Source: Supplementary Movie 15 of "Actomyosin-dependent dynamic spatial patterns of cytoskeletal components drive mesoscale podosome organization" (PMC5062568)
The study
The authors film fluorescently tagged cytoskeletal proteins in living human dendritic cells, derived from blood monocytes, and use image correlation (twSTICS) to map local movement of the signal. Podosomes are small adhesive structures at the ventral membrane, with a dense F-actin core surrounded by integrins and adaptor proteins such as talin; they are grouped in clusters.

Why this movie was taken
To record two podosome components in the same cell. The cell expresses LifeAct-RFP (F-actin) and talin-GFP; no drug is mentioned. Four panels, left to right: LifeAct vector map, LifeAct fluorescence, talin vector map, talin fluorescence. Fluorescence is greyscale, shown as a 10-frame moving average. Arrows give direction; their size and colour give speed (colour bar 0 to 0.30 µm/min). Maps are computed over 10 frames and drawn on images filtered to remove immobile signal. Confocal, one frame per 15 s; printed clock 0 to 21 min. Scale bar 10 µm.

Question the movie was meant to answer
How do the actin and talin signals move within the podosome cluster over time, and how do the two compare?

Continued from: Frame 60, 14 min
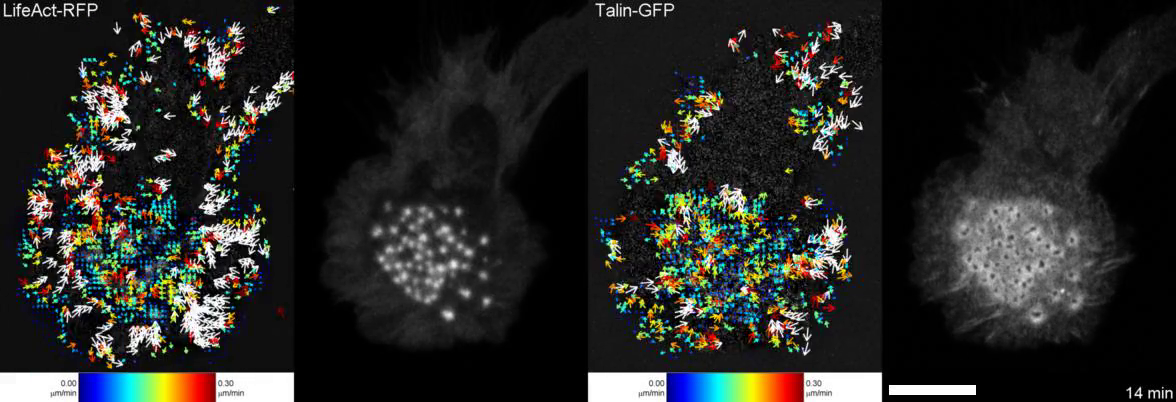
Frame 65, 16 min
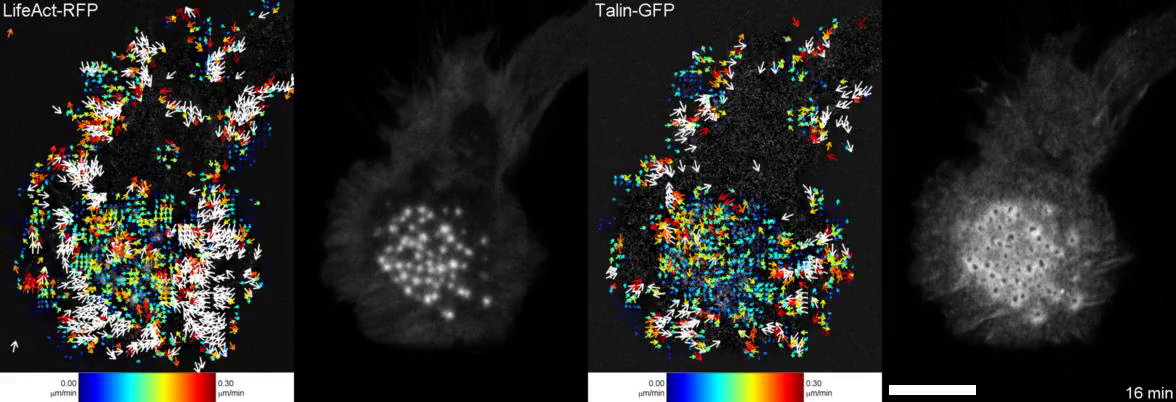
The cell's inward actin flow now reaches further in from its active flank, mostly across ground that podosomes have already left. LifeAct vectors above 0.30 µm/min along that flank merge with the dense far-corner patch, and by 16 min fast inward motion reaches the few podosomes still scattered there and the edge of the main cluster. Two isolated cores on this flank fade. With few anchored podosomes left, the flow probably meets little resistance; fewer bright cores could also stop weighing the velocity estimate down. By 16 min, inward flow has also thickened along the far side.

Talin follows only partly: it gains some fast inward vectors on the active flank, consistent with local drag, but no band as broad as actin's. Its fast patch facing the extension disappears, and moderate to fast motion builds on the opposite side of the cluster, then partly fades. Much of its centre, and the side beside the active flank, stays slow while actin there shows moderate to fast patches, so regional agreement weakens again. Most cores of the main cluster and their talin holes hold their places, with about 53 cores in all.

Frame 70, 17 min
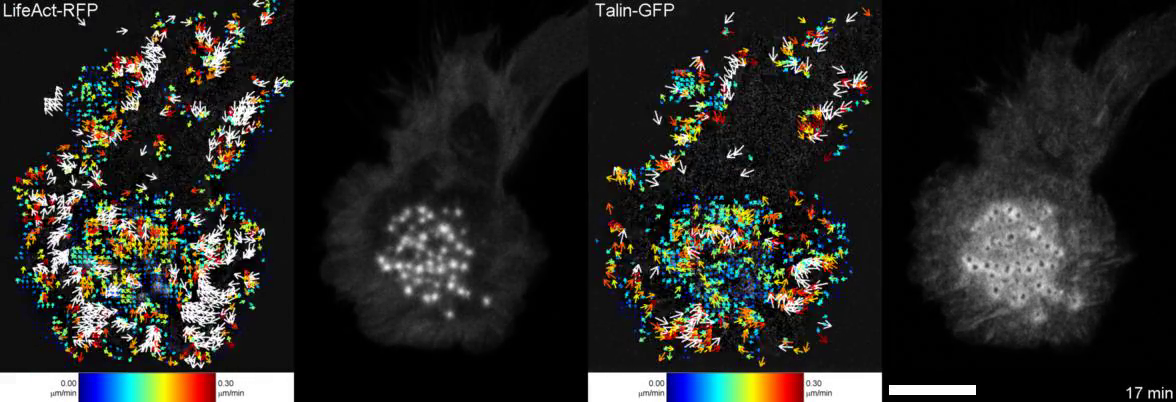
Fast motion moves into the podosomes between the cluster's centre and its extension-facing side, and here actin and talin agree better than at 16 min. LifeAct vectors above 0.30 µm/min form a compact patch there, which spreads by 17 min into a broader, moderately fast band with locally aligned groups. Talin quickens in much the same area at about the same time, while both proteins stay largely slow in parts of the far half. A local rise in actomyosin tension pulling on linked podosomes and their talin could explain this, though simultaneous turnover could too, and the 2.5 min windows cannot show that either leads.

On the active flank, inward actin flow narrows nearer the cell edge. Talin there keeps a small fast patch beside actin, consistent with local drag. Actin flow strengthens along part of the opposite flank.

Podosome loss resumes: cores fall from about 53 to 48, including the last isolated ones along the middle of the active flank, so the cluster's boundary there draws in. The remaining cores and talin holes keep their places.

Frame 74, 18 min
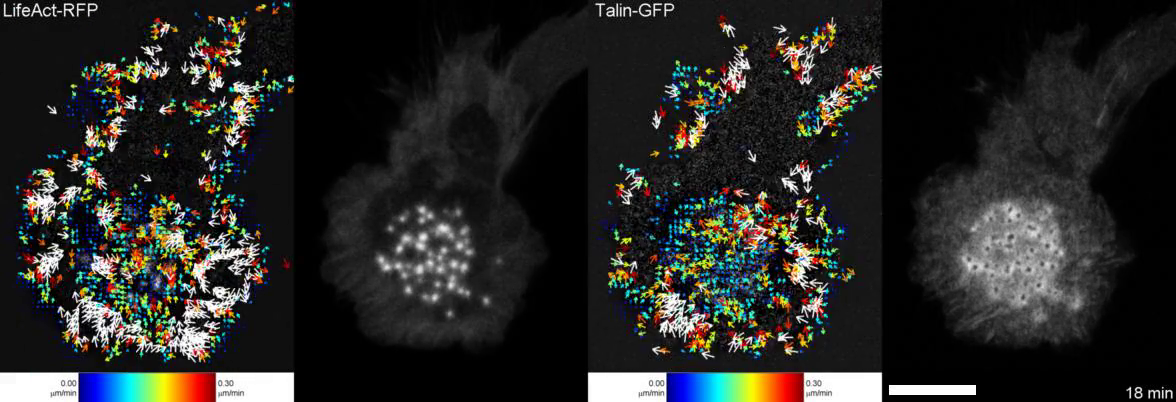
The fast band that actin and talin shared breaks up, and the two proteins separate. By 18 min, LifeAct's faster, mixed-direction patches lie mainly near the centre, in the far half and toward one side. Talin slows in those regions and gathers its fast motion, some above 0.30 µm/min, in the extension-facing quadrant near the opposite flank, where actin is only moderately active. Shifting actomyosin tension alone should carry both, so the coupling is at best regional and intermittent; exchange of talin at adhesions could add motion of its own.

Around the cluster, inward actin flow along the far side closes into a broader band by 18 min. At one far corner, talin forms a dense inward patch beside actin, which it lacked in recent intervals. The talin streaks there mark focal adhesions, so actin may be dragging talin through them, or the adhesions may be sliding; the cell edge retreats too slowly to account for it.

The cluster keeps shrinking, from about 48 to 42 cores, with losses scattered through its edge and centre. Surviving cores and talin holes stay put.

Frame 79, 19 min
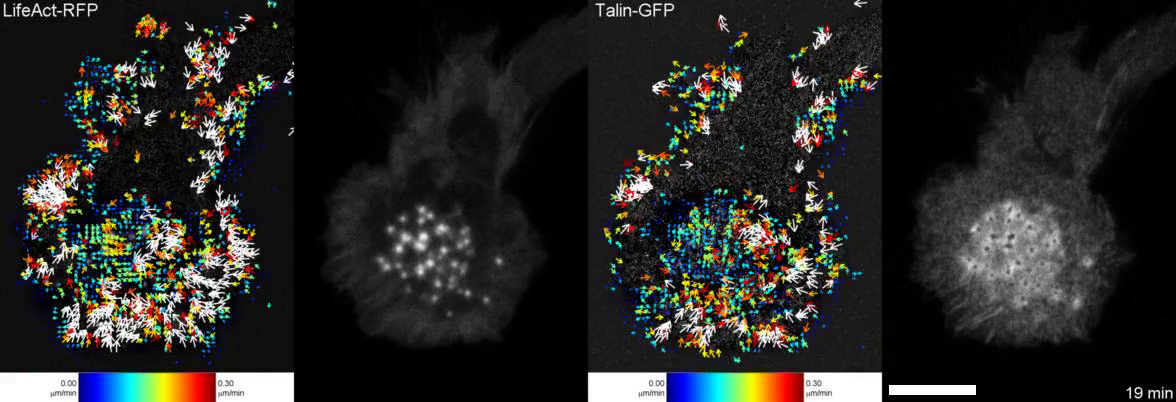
Actin and talin now share a fast region in the extension-facing quadrant of the podosome cluster toward one flank, and the match is the closest so far. LifeAct vectors above 0.30 µm/min spread there by 19 min, where talin has kept a fast patch since 18 min. The podosomes in that quadrant are dimming at the same time: its LifeAct signal falls by about a quarter, and their cores become faint and blurred. Actomyosin tension pulling on linked podosomes could move both proteins, but so could disassembly, as actin and talin leave failing podosomes together. Talin being fast there first argues against a simple picture in which actin always leads. Near the centre, a small aligned actin group briefly quickens and then slows, while a moderately fast aligned patch forms toward the opposite flank. Talin there stays mostly slow.

Inward actin flow thickens along the flank beside the shared region and, after partly breaking up, closes again along the far side. Talin's dense far-corner patch fragments while actin there stays fast, so the drag suggested at 18 min was probably transient. Both proteins form compact fast patches near the extension's base on the other flank. About five more cores go and none appear, leaving 37; those on the far side are fading too.

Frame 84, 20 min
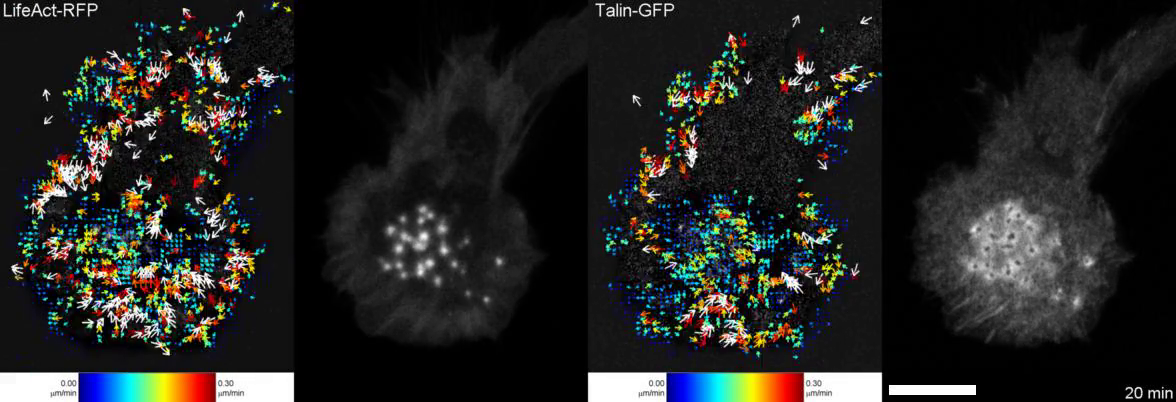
The podosome cluster loses a third of its remaining cores in about a minute, from 37 to 25, the fastest loss seen so far. The cores that were dimming in the extension-facing quadrant toward one flank fade out, as do most of those on the far side, including the isolated core near the far edge. No drug is mentioned, so this is probably the cell's own disassembly of podosomes, though a slight lift of this membrane out of the imaged plane could add to it.

The fast motion that actin and talin shared in that quadrant peaks as the cores fade, then dissolves: by 20 min LifeAct vectors above 0.30 µm/min shrink to a small group, and talin falls to slow or moderate motion. Shared motion that ends as the podosomes go fits disassembly at least as well as a pull that relaxes. In the far half, fast actin remains and, by 20 min, includes a compact aligned group. Talin has its own fast group nearby, toward one flank, but the two overlap only roughly.

Inward actin flow thins along the far side and breaks up on the flank beside the former shared region. At the extension's other flank, fast motion of both proteins spreads along the edge, consistent with local drag or edge movement.

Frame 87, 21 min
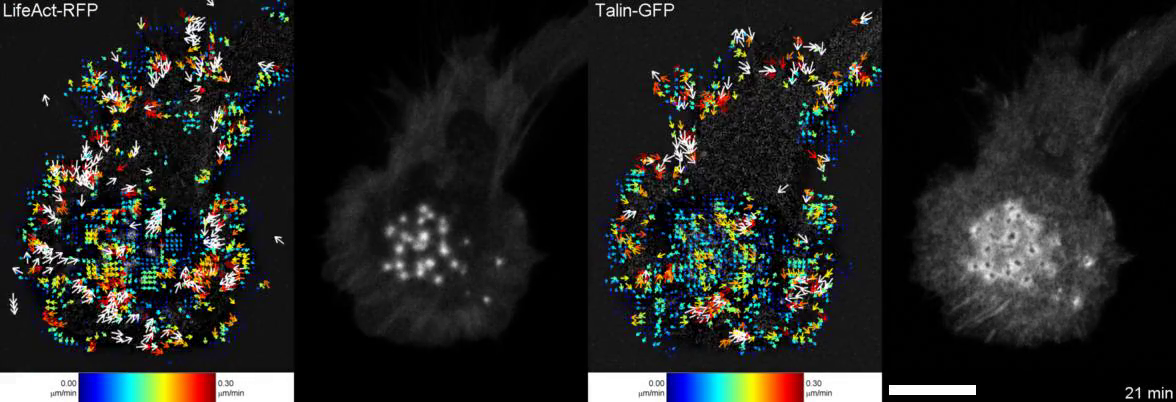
The podosome cluster ends the movie much reduced but with its surviving cores still anchored: about 20 cores span roughly 9 µm, and a few isolated podosomes persist toward one flank and far corner. The rapid loss has slowed, with the total steady at about 24–26.

Faster actin shifts from the centre toward one flank. The compact, aligned LifeAct group in the centre of the far half slows from about 0.30 µm/min to roughly half that while largely keeping its alignment. Actin toward the flank quickens into aligned patches and by 21 min adjoins inward flow from the far corner. A waning local pull and a new one nearer the incoming flow would explain this, though actin turnover could contribute.

Talin shares this only loosely. It stays slow to moderate among the cores, loses much of its fast motion at the far edge, and keeps a fast group by the opposite far corner, where actin is also fast. Regional coupling therefore remains intermittent. Inward actin flow thins along the far side, with fewer fast vectors around the cluster than at the start, while both proteins remain fast at the extension's base on one flank. Long talin streaks remain in the far-side margin where podosomes used to stand close by.

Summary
Podosomes anchor this dendritic cell, each an actin core in a talin-rich adhesive zone, with actomyosin filaments linking neighbours. Over 21 min the cluster shrinks from roughly 90 cores across about 16–17 µm to 24–26, about 20 of them in a main group 9 µm wide; the talin field contracts with it. Loss is uneven in time: slow to 6 min, faster at 7–11 min, a plateau near 50 at 12–16 min, then rapid to 20 min, when a third of the cores go in about a minute. The far side empties by about 10 min, is refilled by new podosomes at 11–15 min, and empties again. The centre lasts longest. Surviving cores hardly move (12 of 77 tracked from the start remain, mostly within 0.3 µm), so the sheet is taken apart rather than migrating.

Meanwhile actin flows mostly inward from the margin, often above 0.30 µm/min, most extensively near 3, 7 and 16 min, and little by 21 min. The edge retreats only about 1 µm in all. Where podosomes have gone, actin usually moves faster than it did when they stood there.

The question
Partly answered. Within the cluster both proteins move in small, changeable patches of mixed direction, actin typically at 0.19 and talin at 0.15 µm/min. They are coupled, but loosely: fast actin patches coincide with fast talin patches in the same window (mean correlation about 0.3), and this vanishes when the maps are offset by more than about 1.5 min or taken from unrelated times. The match is best at zero offset, so neither protein clearly leads at the resolution of 2.5 min windows. It varies: strong near 17 and 19 min, absent near 11 min. Flow axes also agree weakly in the cluster and better at the margin, where talin joins actin's inward flow only in patches. In the same study's actin–vinculin movie, the speed maps match somewhat better (about 0.44). The movie does not report force. Shared tension, actin turnover coordinated by monomer exchange (PMC10202956) and podosome disassembly could each move both proteins.

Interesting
1. The cluster loses most podosomes without added drug, yet refills one area in between. Untreated clusters in three other movies of the study kept most or all of their cores for about 22 min, so this cell is unusual. I am confident of the loss and refilling, not of the cause; survivors stay bright, which argues against simple bleaching. Cores leaving the imaged plane remain possible. Track cores in 3D and vary the illumination.

2. The closest actin–talin agreement, at 18–20 min, occurs where podosomes are fading, and it ends when they are gone. Coordinated vectors may therefore report disassembly as well as pulling. Confidence is moderate. Compare maps in regions of stable and failing podosomes, with and without blebbistatin.

3. As the far side empties, talin streaks there lengthen from under 3 to roughly 4–5 µm and persist. Talin also forms bright spots beside a far-corner podosome at 7–10 min, and that podosome outlives its neighbours. Adhesion may be shifting from podosomes to focal adhesions, perhaps through RhoA–myosin activity. I am fairly sure of the lengthening, not of the cause. Image vinculin or paxillin, and inhibit ROCK.

